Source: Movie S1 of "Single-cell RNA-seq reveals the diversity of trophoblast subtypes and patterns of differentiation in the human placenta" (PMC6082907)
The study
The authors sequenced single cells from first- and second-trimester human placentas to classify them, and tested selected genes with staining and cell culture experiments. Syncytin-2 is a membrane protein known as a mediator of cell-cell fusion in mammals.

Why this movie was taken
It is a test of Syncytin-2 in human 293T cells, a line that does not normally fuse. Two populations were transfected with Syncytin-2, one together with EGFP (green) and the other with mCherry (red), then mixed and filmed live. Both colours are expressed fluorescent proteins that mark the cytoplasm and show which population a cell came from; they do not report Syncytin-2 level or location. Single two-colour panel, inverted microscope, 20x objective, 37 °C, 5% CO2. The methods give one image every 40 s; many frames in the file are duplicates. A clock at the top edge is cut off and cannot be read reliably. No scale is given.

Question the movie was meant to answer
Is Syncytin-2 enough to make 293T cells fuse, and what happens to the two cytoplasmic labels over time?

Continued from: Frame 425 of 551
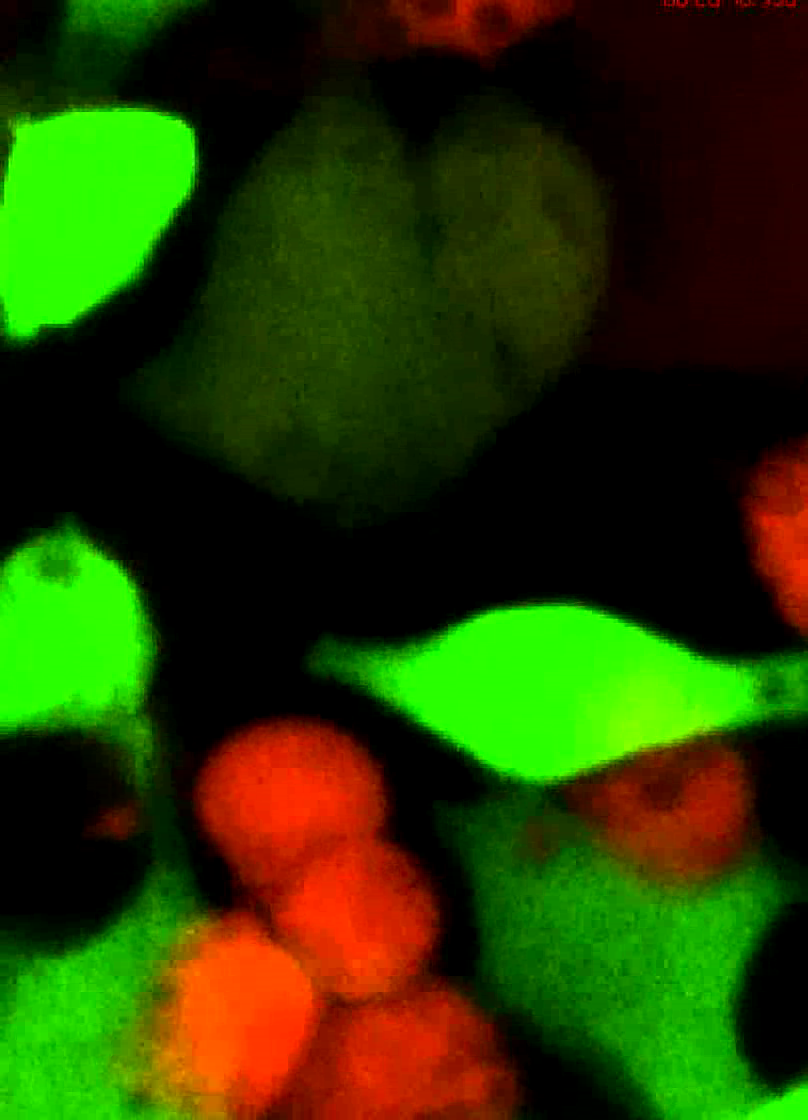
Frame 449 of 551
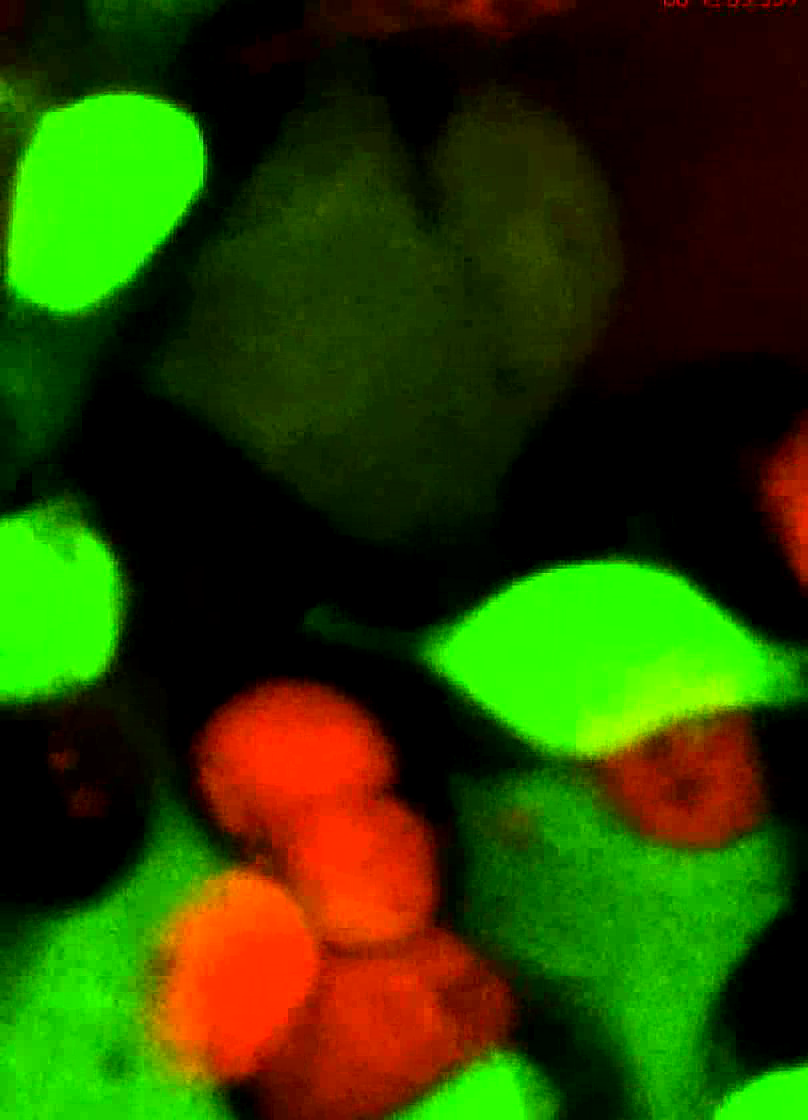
The fused cell is settling into a shared, flattened body while keeping two upper lobes. It dims gradually as its lower end extends, and the seam beside the third body is now hard to follow below the upper notch. The labels remain mixed throughout, with a similar ratio, which supports a broad cytoplasmic connection at the base. The persistent notch suggests that cortex and adhesion reshape more slowly than cytoplasm mixes.

The other contacts mostly test separation. The lower-left EGFP cell pulled back and its strand to the spread cell thinned and vanished, supporting a retraction fibre. The bright EGFP spindle shortened and thickened, leaving a fine tail. It still overlaps the right-hand mCherry cell, whose exposed body remains largely EGFP-free, so prolonged contact has produced no evident mixing.

A faint EGFP area appeared late beneath the upper-left bright cell. It could be a thin extension or EGFP entering an unlabelled neighbour; the donor is too bright to show modest loss.

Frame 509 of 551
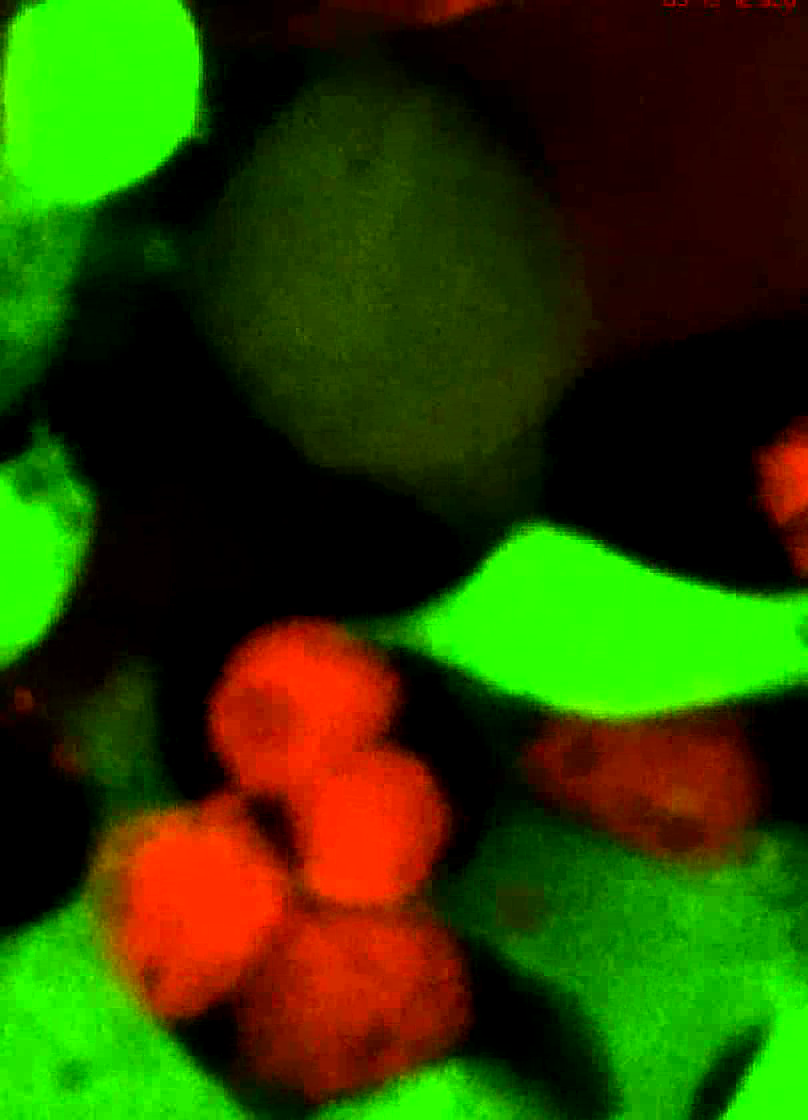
The fused cell has now drawn itself into a single rounded mass. The notch between its upper lobes filled in first, then the lower end and side edges pulled in, leaving a smooth oval with EGFP and mCherry still mixed throughout. Cortical tension acting around a now continuous cytoplasm probably erased the lobes, so reshaping has caught up with mixing, although internal membranes and nuclei cannot be resolved. A brief EGFP-rich patch near the upper-left bright cell was probably an overlying edge, since it vanished without shifting the overall ratio.

The right-hand mCherry cell slid out from under the EGFP spindle, and their double-labelled zone disappeared. It emerged without EGFP through its cytoplasm, strong support for overlap rather than fusion. It does carry one small, weakly EGFP-positive spot, which stays compact and so is probably an inclusion or adhering fragment. Among the clustered mCherry cells, a gap opened and brightness still differs, so at least some remain separate.

The spread EGFP cell probably pushed a thin process up beside them. EGFP beneath the upper-left bright cell strengthened and became patchy, but extension versus transfer remains unresolved.

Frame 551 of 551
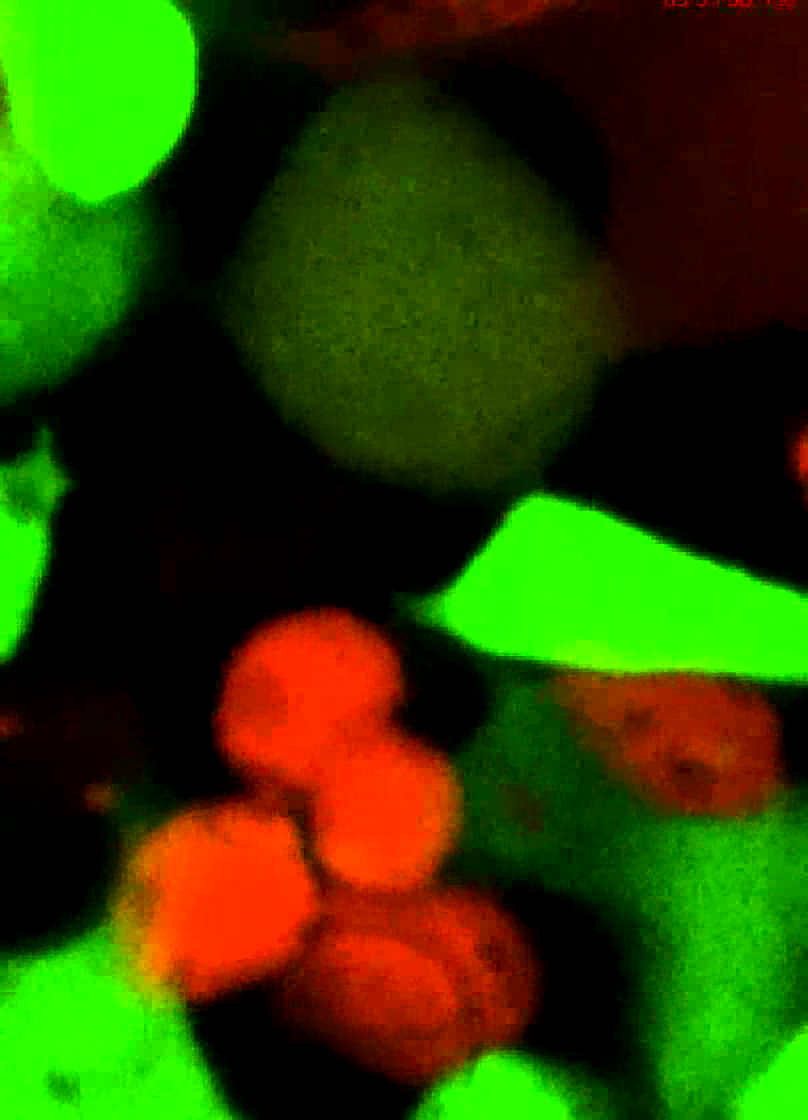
The fused cell is holding as one rounded mass. Its top tapers and its flanks shift slightly, but EGFP and mCherry stay evenly mixed and no lobes return, so the merger appears stable over this interval.

The surrounding cells mainly remodel their adhesions. The EGFP-filled lower cell advances a dim, probably thin lobe between the mCherry cells, while the right-hand mCherry cell slips back under the EGFP spindle; neither pair equalizes. The lowest clustered mCherry cell flattens late, revealing a sharply bounded, brighter oval, probably its nucleus, although an overlying cell could look similar. The thin process beside the cluster fades, consistent with retraction.

EGFP beneath the upper-left bright cell now fills a broad, smooth body, more like a cell than a process. Its persistent brightness step argues against a wide pore, but its origin remains unresolved.

Overall, one clear mixed-label fusion among many unproductive contacts supports Syncytin-2-driven fusion; proving sufficiency requires a control without Syncytin-2.

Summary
Syncytin-2 is a captured viral envelope protein. From other work, it binds MFSD2A on a neighbouring cell and refolds to pull the two membranes together. EGFP and mCherry stay apart while membranes are intact and mix once a pore opens. Times are frame numbers, because the clock is unreadable. About one frame in five is a repeat, so a frame averages roughly 32 s if distinct images are 40 s apart.

From frames 1 to 123, the 293T cells made and remade contacts without clear mixing of the two labels. At about frame 161, an EGFP cell pressing a process along an mCherry cell fused with it: EGFP entered the mCherry cytoplasm while the donor dimmed and gained mCherry. The rounded cores, probably nuclei, followed later, and the label ratios were similar by 293. An EGFP arm had by then probably fused with an unlabelled cell in the lower cluster (from about 239). By 341, the fused cell had probably taken in a second unlabelled neighbour. It spread by 409, tightened by 425 with its upper lobes still notched, rounded into one mass by 509, and stayed rounded and mixed to 551. Most other contacts showed no clear mixing, though the brightest EGFP cells could hide modest losses.

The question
The movie answers this partly. It clearly shows cytoplasmic merger between Syncytin-2-transfected 293T cells: the labels are separate at frame 1, unevenly mixed through a narrow neck at 193, similar in ratio by 293, and still mixed at 551. Reciprocal gain and loss, followed by joint reshaping, rules out simple overlap. Cytoplasmic entry took a minute or two, while evening out took roughly an hour.

Sufficiency is not proven. Neither of the paper's two movies is a control without any Syncytin-2, only one mixed-label fusion is clear, and the protein itself is not visible. 293T cells must also supply receptor and other host factors; other work treats them as constitutive expressers of syncytin receptors (PMC11444194). At best, adding Syncytin-2 would be enough in this cellular setting, and not at every contact.

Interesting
1. Unlabelled cells may join. A dark neighbour gained both labels in about the fused cell's ratio (about 303 to 331) without a rise in total label, and another gained EGFP, first around and then within a nucleus-like centre (239 to 268). One Syncytin-2-bearing partner is expected to suffice, since syncytins need to be on only one membrane (PMC11444194). The paper's second movie, which pairs expressing with non-expressing cells, also shows EGFP appearing in a dark cell. I am fairly sure for the lower cluster and moderately sure for the third body, where a new lobe remains possible. Test: mix transfected cells with untransfected, membrane-dyed cells, with and without MFSD2A knockout.

2. Merger proceeds in steps. Cytoplasm exchanged within a few frames of 161, the rounded cores lagged by about 20 frames or more, and lobes lasted past 449 and vanished by 509. Nuclear pores, the narrow neck, and cortex and adhesions may set these three paces. I am confident of the order, less so of the causes, because the third body joined later and no nuclear or membrane marker is present. Test: image nuclei, membrane and actin while inhibiting myosin II.

3. Prolonged contact often fails. The bright EGFP spindle and the right-hand mCherry cell met repeatedly, yet the mCherry cell emerged by 509 with only a compact EGFP spot and no spread through its cytoplasm. Surface Syncytin-2 or receptor may vary between cells. I am fairly sure they did not fuse, but unsure why. Test: tag or stain both proteins and relate their levels to fusion at each contact.

